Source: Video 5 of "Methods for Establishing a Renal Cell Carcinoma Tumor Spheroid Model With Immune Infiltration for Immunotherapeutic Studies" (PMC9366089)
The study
The authors form spheroids from human clear cell renal carcinoma cells, add human immune cells, and use live imaging to test immunotherapy antibodies against PD-1.

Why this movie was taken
It is one of a set with one video per condition. A 2-day-old spheroid seeded from 10,000 RCC7 cells (PD-L1-positive) sits in a cell-repellent round-bottom well. Conditions were no PBMCs, non-activated or IL-15-activated allogeneic PBMCs (100,000 per well, 10:1), each with no antibody, nivolumab or pembrolizumab. The file has no descriptive caption; PBMCs are present here, but their activation state and the antibody are unsure (possibly non-activated with nivolumab). Single panel: brightfield with red overlay, 4× objective. Red is propidium iodide, which marks dead cells; background was set so that spheroids without PBMCs show no red. Images were planned every 2 h; the printed clock runs from 0 to 5 d 14 h. No scale bar.

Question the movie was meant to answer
Do the spheroid's shape and the red signal change during culture with PBMCs, and if so when and where?

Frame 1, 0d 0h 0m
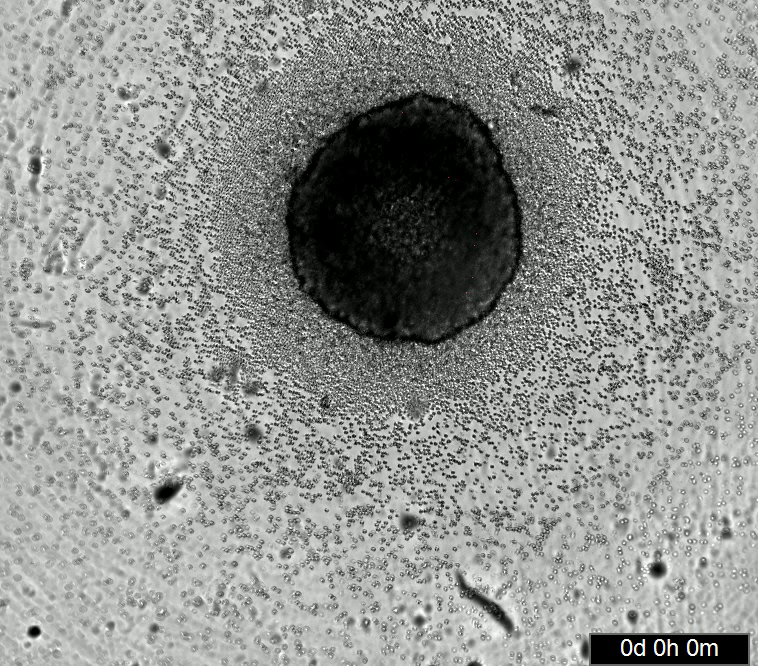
The RCC7 tumour cells have already bound one another into a compact, roughly round spheroid, so thick that it blocks most of the transmitted light, with a well-defined edge that suggests strong cell-cell adhesion and little shedding. The repellent well denies these cells a surface to spread on, so they hold to each other instead. The small round cells packed around it, thinning outward, are the PBMCs; they have probably rolled down the curved floor by gravity, so their crowding here is not yet evidence of attraction to the tumour.

PBMCs normally include T cells, NK cells, B cells and monocytes. Allogeneic T cells can recognise foreign HLA, and NK cells can kill targets lacking enough inhibitory ligands, both through perforin and granzymes. PD-L1 on RCC7 cells can restrain PD-1-bearing T cells, the brake that nivolumab or pembrolizumab would release, if either is present here. Propidium iodide enters only cells whose membranes have failed, so it reports late death, in tumour cells or PBMCs alike.

At the start, only a few faint propidium iodide points lie over the spheroid, and its margin is intact. Little death is therefore detectable, though the set background and the dense core could hide some. The test is whether the PBMCs invade, kill or loosen this tissue.

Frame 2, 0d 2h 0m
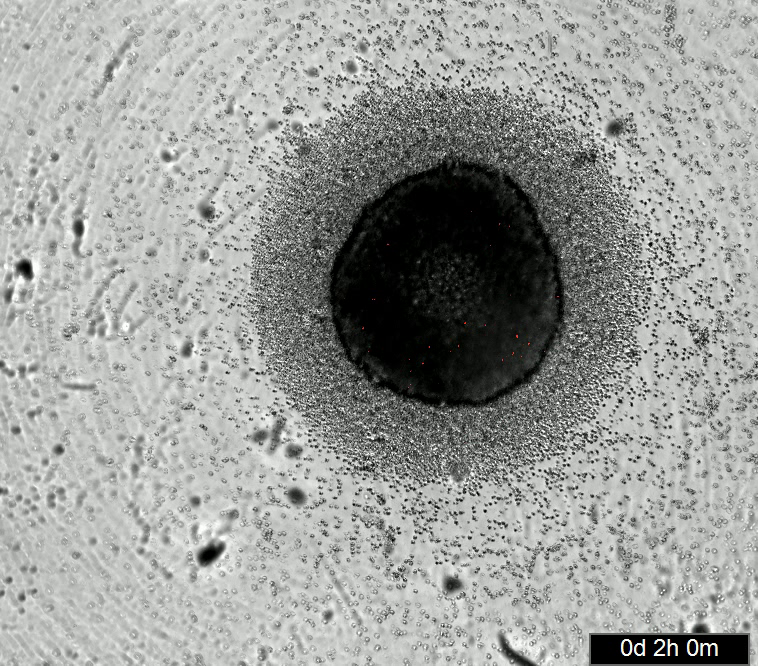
The PBMCs are still gathering at the bottom of the well, and the RCC7 spheroid has not yet visibly responded. The loose fringe of immune cells has drawn into a denser, sharper-edged collar all round the tumour, leaving the slope outside it sparser. Sedimentation down the curved floor probably explains most of this; lymphocyte crawling or cell-cell adhesion could add to it, but chemotaxis is not needed. The spheroid keeps its size and continuous edge, so its adhesion holds and there is no clear invasion.

Propidium iodide points have risen from a handful to roughly two dozen, scattered over the spheroid and somewhat commoner on one side, while the collar shows almost none. Most PBMCs therefore probably have intact membranes. The labelled cells may be tumour cells already dying that the dye has only now reached, handling-damaged PBMCs resting on top, or early NK-cell kills. Newly primed allogeneic T-cell killing usually takes days, so it is an unlikely cause at two hours.

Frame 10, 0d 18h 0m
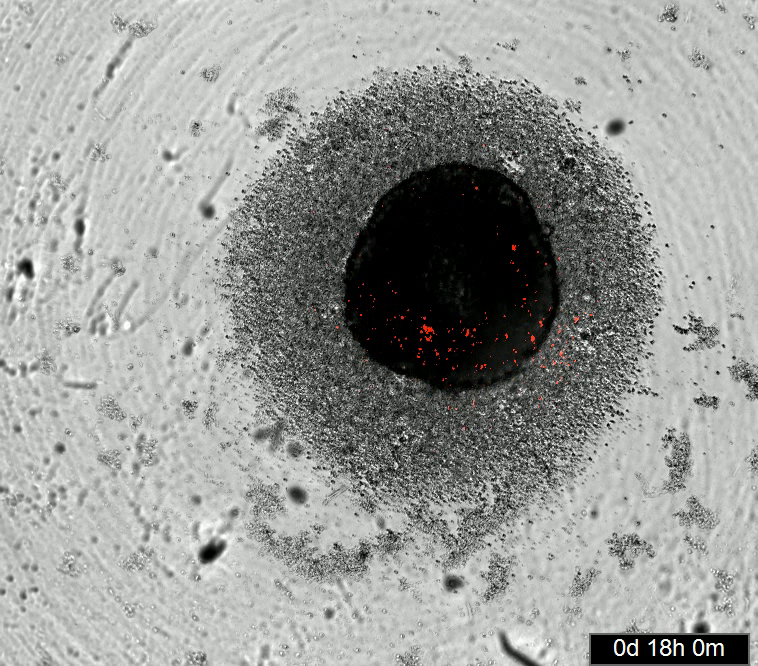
The RCC7 spheroid is tightening while a limited wave of cell death appears on one side of it. Its diameter falls by roughly 6-7%, its edge stays continuous, and the paler centre darkens, as if the tissue is becoming rounder and thicker. Cadherin adhesion and actomyosin tension probably drive this compaction, which young spheroids often show without immune cells; cell loss could contribute, but no fragments break away.

Propidium iodide-positive cells increase mainly between 4 and 12 h, then change little. A few also appear in the neighbouring PBMC collar, so some dead cells are probably PBMCs. The early rise and plateau fit NK-cell killing of a susceptible subset, or a finite pool of already damaged cells, better than newly primed T cells. Uneven immune contact could explain the one-sided pattern.

The PBMCs widen their collar as stragglers arrive, while others up the slope gather into clusters. Integrin-mediated adhesion between leukocytes may hold these together, but clustering alone does not show activation.

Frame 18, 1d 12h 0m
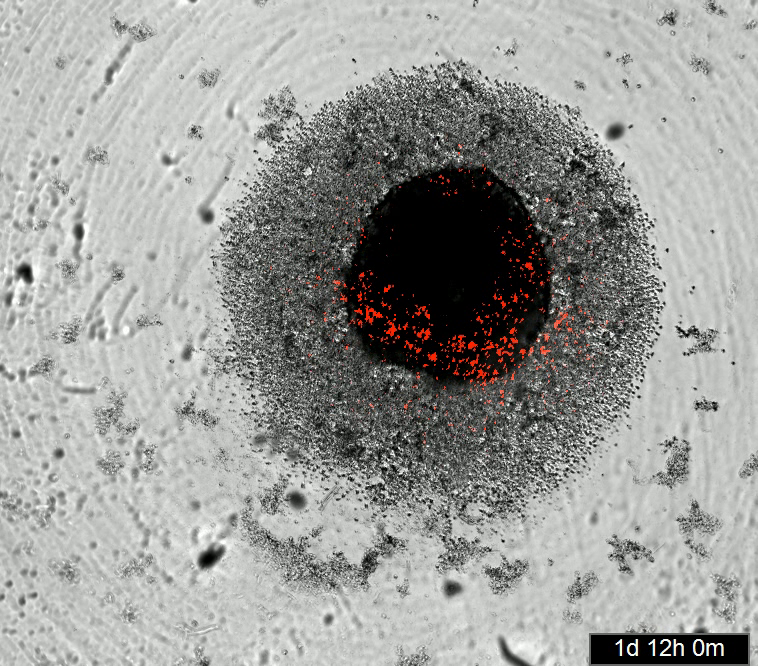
Cell death in the RCC7 spheroid is now climbing steadily, so the earlier plateau was only a pause. That weakens the idea of a finite pool of already damaged cells and favours continuing injury. Propidium iodide-positive cells multiply and merge into patches along the side first affected, then extend up both flanks, with a few at the opposite margin by 36 h. The centre stays unlabelled, unlike a starved necrotic core, although dense tissue could hide dye there. Because spheroids without PBMCs were set to show no signal, immune attack is the likeliest cause: probably NK cells first, perhaps with pre-existing alloreactive memory T cells joining.

More labelled cells also lie in the adjoining collar; these could be dying PBMCs or shed tumour cells. The spheroid narrows by about another 5% yet stays cohesive, so compaction still outweighs any disintegration.

From about 28 h the PBMC collar becomes mottled with dark clumps, as lymphocytes and monocytes probably adhere together. Activated T cells often cluster this way, but clumping alone cannot prove activation.

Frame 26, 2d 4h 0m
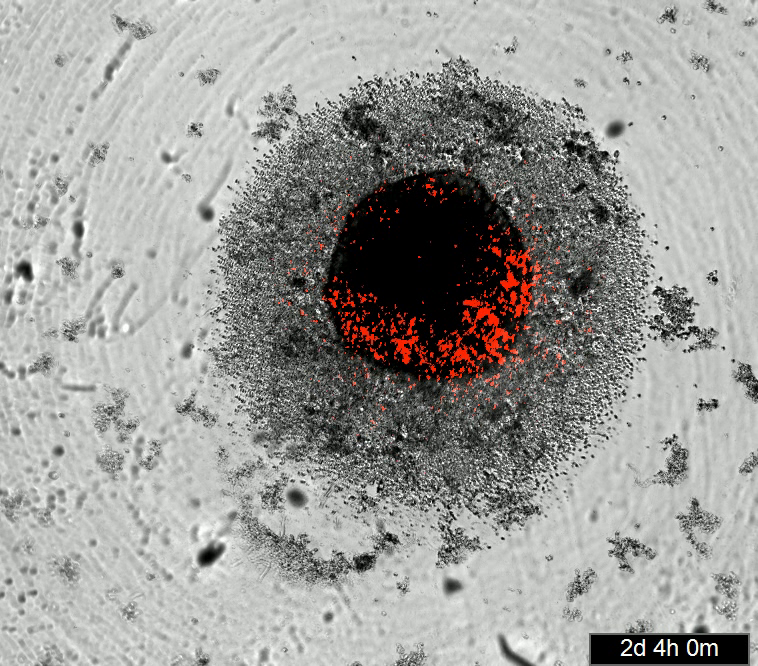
Killing keeps advancing in the RCC7 spheroid, mostly by deepening where it began, so that the labelled share of its projected area roughly doubles to about a fifth. On the first-affected side and the flank next to it, scattered propidium iodide-positive cells merge into broad patches, most clearly from about 44 h. The opposite margin gains a few more dead cells, and the centre only isolated points. This spread from an established focus suggests local killing, perhaps by effector cells that entered there and kill neighbouring targets, although no immune cell can be seen inside. NK cells remain plausible; by two days allogeneic T cells may be starting to contribute.

The spheroid becomes rounder but no longer clearly shrinks, so compaction has slowed. From about 40 h it also moves nearly a tenth of its own diameter through a collar whose rim barely shifts, away from the flank where death is deepening. Pushing by PBMCs, uneven traction at its surface or rolling on the curved floor could do this. Its continuous edge shows that dead cells are still held in the tissue. Label in the collar stays sparse, so most PBMCs probably remain viable.

The PBMCs gather into fewer, coarser clumps, and one group bulges from the collar's rim and separates by 50 h. Cell-cell adhesion with collective movement could do this, possibly reflecting activation.

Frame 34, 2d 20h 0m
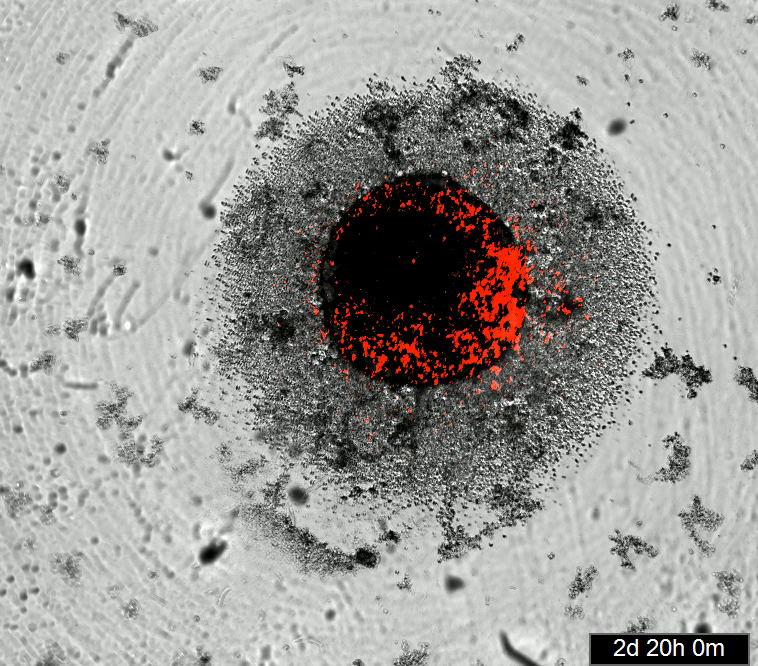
Death in the RCC7 spheroid is concentrating along one flank. Propidium iodide-positive patches there merge into a dense band reaching the tumour edge, and from about 58-60 h labelled cells extend along the margin toward the opposite pole. The side affected earlier looks sparser at its far end, and the pattern of labelled cells turns by roughly 15 degrees toward the dense flank, so the spheroid is carrying part of its dead region round. It also shifts a further twentieth of its diameter away from that flank, so it may be rolling on the well floor. The turn is too small to account for all the new label along the margin, and total label still rises, so local killing probably continues.

Beside this flank, a PBMC clump lies slightly closer to the tumour and gains propidium iodide-positive cells from about 60 h, with others scattered between. These may be shed tumour cells caught by leukocytes, or PBMCs dying after contact; the dye cannot distinguish them.

The spheroid keeps its diameter and outline, so adhesion still holds the injured tissue together. A detached PBMC cluster contracts and changes shape, indicating continuing adhesion and probably active motility.

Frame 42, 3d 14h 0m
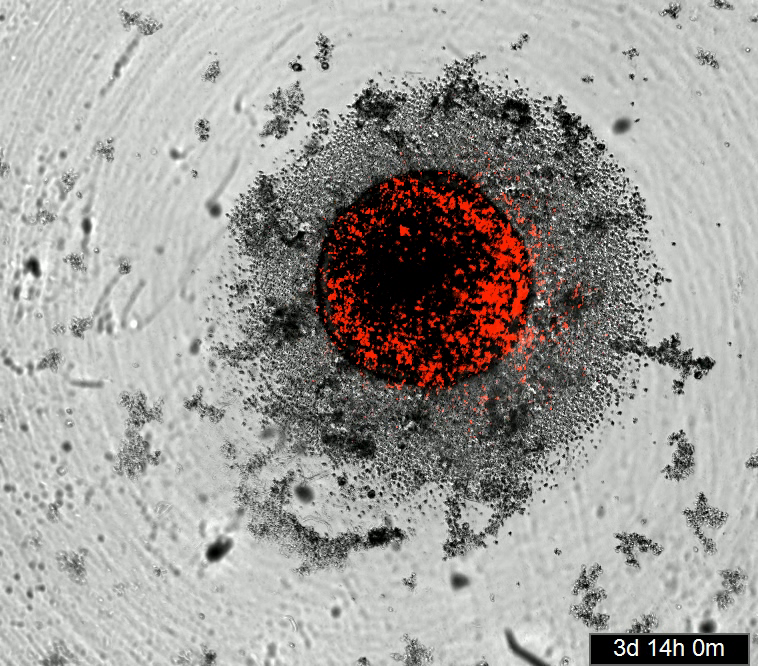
Death in the RCC7 spheroid is no longer confined to one side: propidium iodide-positive cells now ring the tumour and extend inward, though they remain thinner on the side away from the dense flank. The margin between the earlier foci fills first, around 74-76 h, and the formerly sparse opposite flank fills mainly between 78 and 84 h. Because the original dense flank keeps its label and total label grows by about half, rotation alone cannot explain this; new cells are dying. This outside-in pattern fits killing by PBMCs touching the surface. Allogeneic T cells are now plausible partners for NK cells, and cytokines or nutrient depletion could add stress. Label over the centre remains sparse, though death deep inside could be hidden.

The spheroid stays round and continuous but widens by roughly 3%, so compaction has stopped; swelling of dying cells, slight loosening or growth of surviving cells may be responsible.

The PBMC collar draws in on one side and becomes coarser and clumpier at its rim. By 84 h a formerly separate cluster joins it through a strand of cells, suggesting adhesion and probably motility. Most collar cells still exclude the dye.

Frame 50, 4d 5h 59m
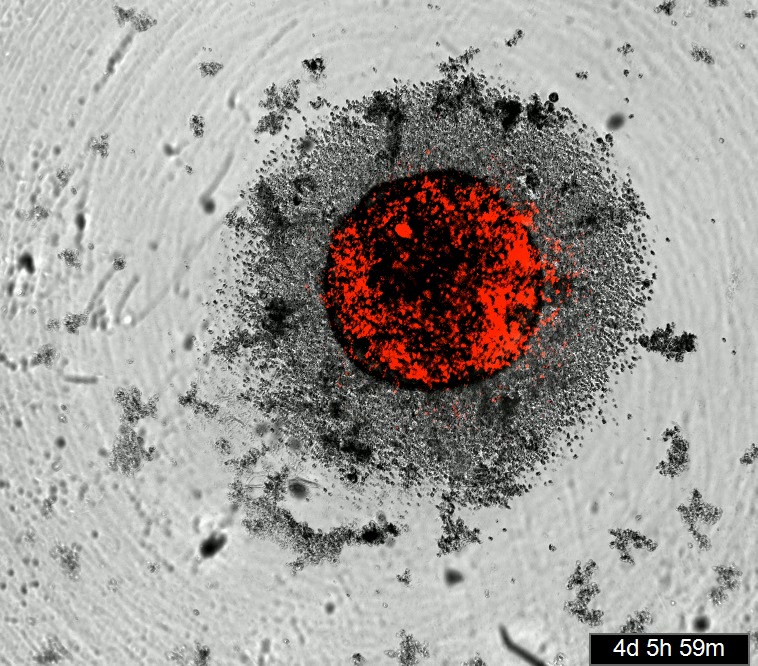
Death in the RCC7 spheroid is now reaching its centre, the last largely unlabelled region. From about 3d 22h, scattered and often faint propidium iodide-positive cells appear there, and by the end of this interval they cover roughly a third of the central projection. The marginal foci, especially the flank opposite the densest one, merge into broader patches. The tissue turns little over these hours, and the centre gains label before the spheroid shifts, so this inward spread is mostly new label. Effector cells may be penetrating the tissue, or killing may be advancing over its top or underside, which projects onto the centre in this view. Hypoxia or starvation could add to core death, although PBMC-free spheroids filmed in the same set stay almost unlabelled.

The spheroid widens by about 2% with a continuous edge, so adhesion between cells or their remnants still outlasts membrane failure. From about 4d 2h it moves back toward its dense flank by several per cent of its diameter, perhaps rolling or pushed by PBMCs. One small, bright focus off the centre enlarges.

Label in the collar thins beside the dense flank, perhaps through DNA degradation or clearance by phagocytes. The cellular strand to the separate PBMC cluster breaks by 3d 16h and the cluster contracts, so that link was transient. Another clump extends a strand toward the tumour, suggesting continuing motility.

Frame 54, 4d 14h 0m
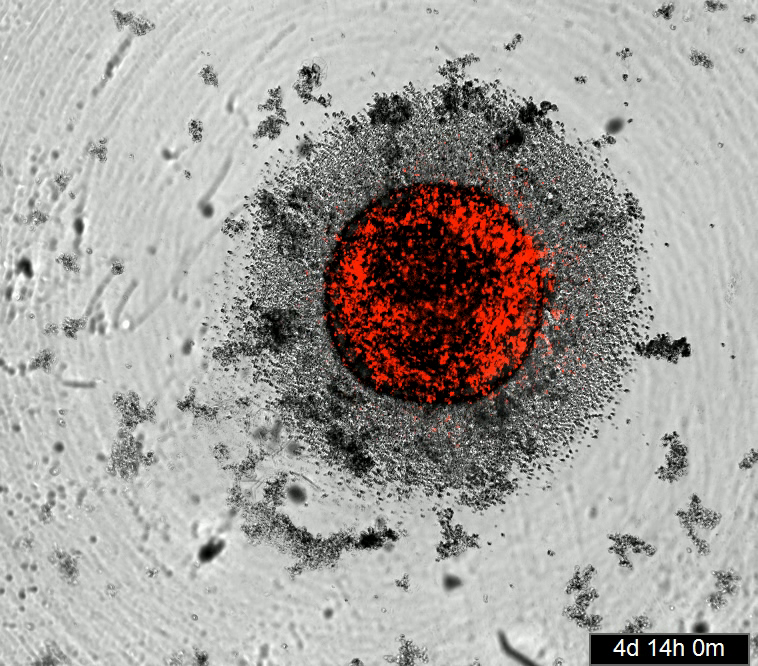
Dead cells in the RCC7 spheroid are becoming more evenly distributed, as killing probably continues between the established foci. Propidium iodide-positive cells fill in along the flank above the densest band and across the half of the centre nearest the well-labelled margin, while the rest of the centre gains mainly faint points. The densest band loosens into finer patches at its lower end by 4d 14h. The spheroid turns by roughly ten degrees over this interval, which may carry part of the band along; DNA degradation or dispersal of dead cells could add to it.

The compact bright focus off the centre vanishes within two hours, too fast for gradual clearance. It was probably a loose clump on the surface that fell away.

The spheroid keeps its size and smooth edge but drifts about 4% of its diameter through the collar, perhaps pushed by PBMCs or resettling. Label in the collar beside the affected flank does not increase overall, so neither shedding of dead tumour cells nor PBMC death is visibly accelerating there. An outlying PBMC cluster opens and reshapes, so some PBMCs probably remain motile.

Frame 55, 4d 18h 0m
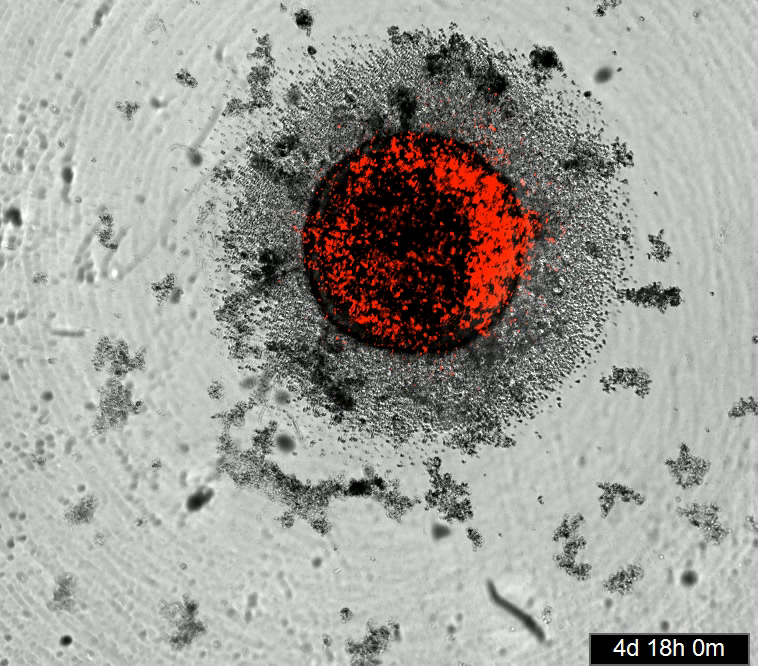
Dead cells in the RCC7 spheroid are now redistributed, and fewer are visible than four hours earlier. Propidium iodide-positive cells on the densest flank form a broad, nearly solid band with a sharp inner border, while the opposite flank thins to fine points and the centre loses about a third of its label. The labelled pattern slides toward the dense flank by about a twentieth of the tumour's diameter relative to its outline, as the spheroid itself moves the other way over the floor. This fits a roll of about five degrees. One scheduled image is missing here and the field has jumped, as it does in the neighbouring wells, so handling of the plate probably caused the roll. The total labelled area drops by about a sixth, which cells cannot achieve by recovering; a changed viewing depth, or loss of dead cells from the surface, is likelier.

Despite this heavy death, the spheroid keeps its diameter and edge, so its adhesive scaffold still holds. Scattered label thins in the collar beside the band, perhaps because the cells were resuspended or resettled. One PBMC clump now touches the tumour edge, and outlying clusters change shape; with the plate disturbed, these changes are weak evidence of motility.

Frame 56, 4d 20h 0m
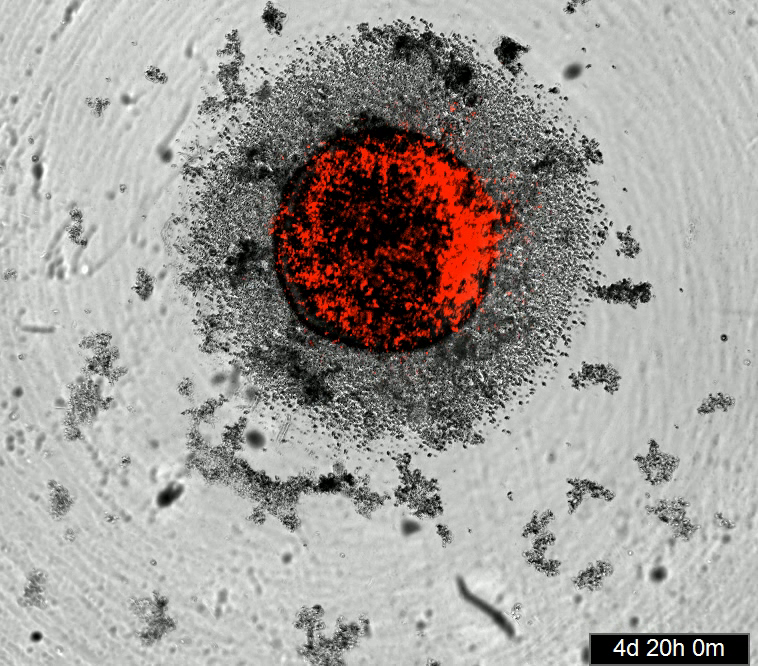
The RCC7 spheroid shows again about the amount of propidium iodide label it had before the disturbance: the labelled area rises by about a sixth within two hours. The centre, the opposite flank and the upper shoulder all gain, and the band on the densest flank becomes fuller. The labelled pattern keeps its place relative to the tumour outline, so tilting or rocking does not explain the gain. Because it restores most of what disappeared at the previous image, a return of focus or renewed dye access is likelier than a burst of killing, although continued death could contribute. The spheroid keeps its edge and widens by no more than 1%, and the whole field moved together, so the tumour did not migrate.

The PBMC clump that stood out from the tumour edge is gone; dark material now hugs that margin, so the clump may have collapsed, settled or crawled onto the tumour. The collar becomes slightly more even as several clumps on one side loosen, perhaps because cells dispersed after the plate was moved. Label in the collar stays sparse, so most PBMCs probably retain intact membranes.

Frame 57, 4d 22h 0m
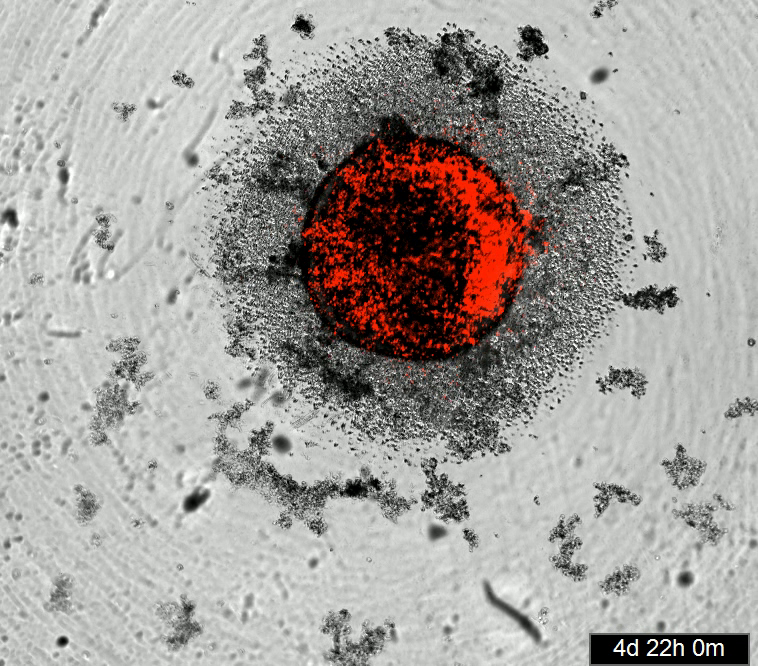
PBMCs are tightening their contact with the RCC7 spheroid while its heavy load of dead cells stays about the same. A dark clump on the side opposite the densest propidium iodide band extends inward through the collar and now meets the tumour edge. Relative to the well floor, it moves much more than the spheroid does, so crawling or adhesive pulling by leukocytes is plausible, though passive settling after the recent disturbance cannot be excluded. Another clump stands out again at the upper margin, where dark material lay against the tumour before, so that material had not been absorbed into it.

The dense flank keeps its band over the upper shoulder, and patches opposite become finer and more spread out. The labelled pattern in the centre keeps its place, so the spheroid is not turning or tilting measurably. It keeps its diameter and cohesion. Neither clump in contact carries obvious label, and nearby death does not clearly rise, so contact here does not yet show killing.

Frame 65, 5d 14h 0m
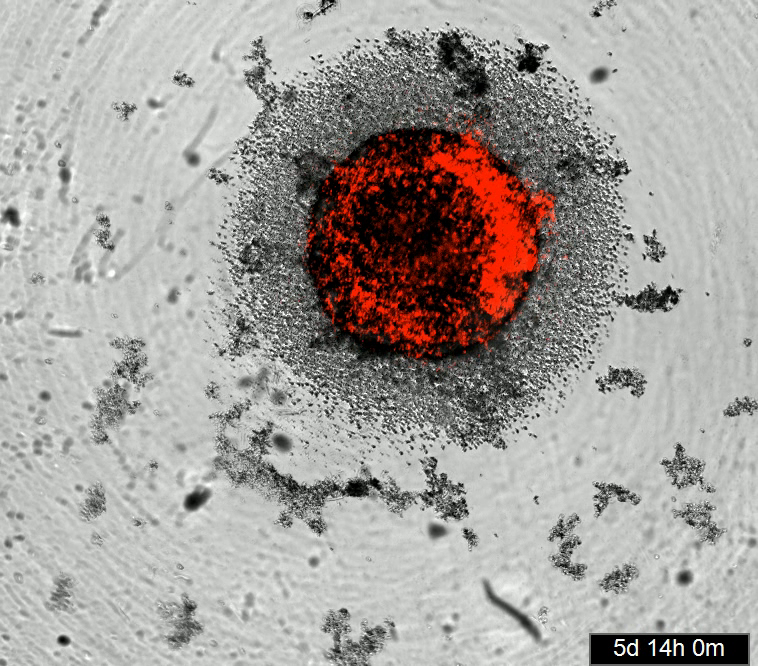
Death in the RCC7 spheroid now advances mainly along the flank where it was already heaviest. The dense propidium iodide band broadens and climbs over the upper shoulder, clearly by 5d 4h, and it persists. Continued local killing is therefore likely, although a slow turn of several degrees in the same direction could add to it. The centre also gains label, mostly scattered and often faint, until it covers nearly half of the central projection; no solid dead core is visible. The opposite margin keeps its patches. Overall the labelled share rises only from about 50% to 55%, so net gain is slower than on the fourth day, perhaps because overlapping dead cells merge in this projection, susceptible targets run out or effectors tire.

Beside the band, scattered labelled cells gather into a compact projection beyond the tumour edge by 5d 0h to 5d 2h, and it remains to the end; these are probably dead tumour cells loosening there or dead PBMCs adhering. Elsewhere the spheroid stays round and cohesive, and it widens by about 3%.

The PBMC collar draws in slightly and becomes more even as dark clumps disperse or merge with the tumour margin. The upper clump is gone by 5d 0h and the opposite one by 5d 12h, with no matching local burst of death, so visible clump contact does not predict killing here. Most PBMCs still exclude the dye.

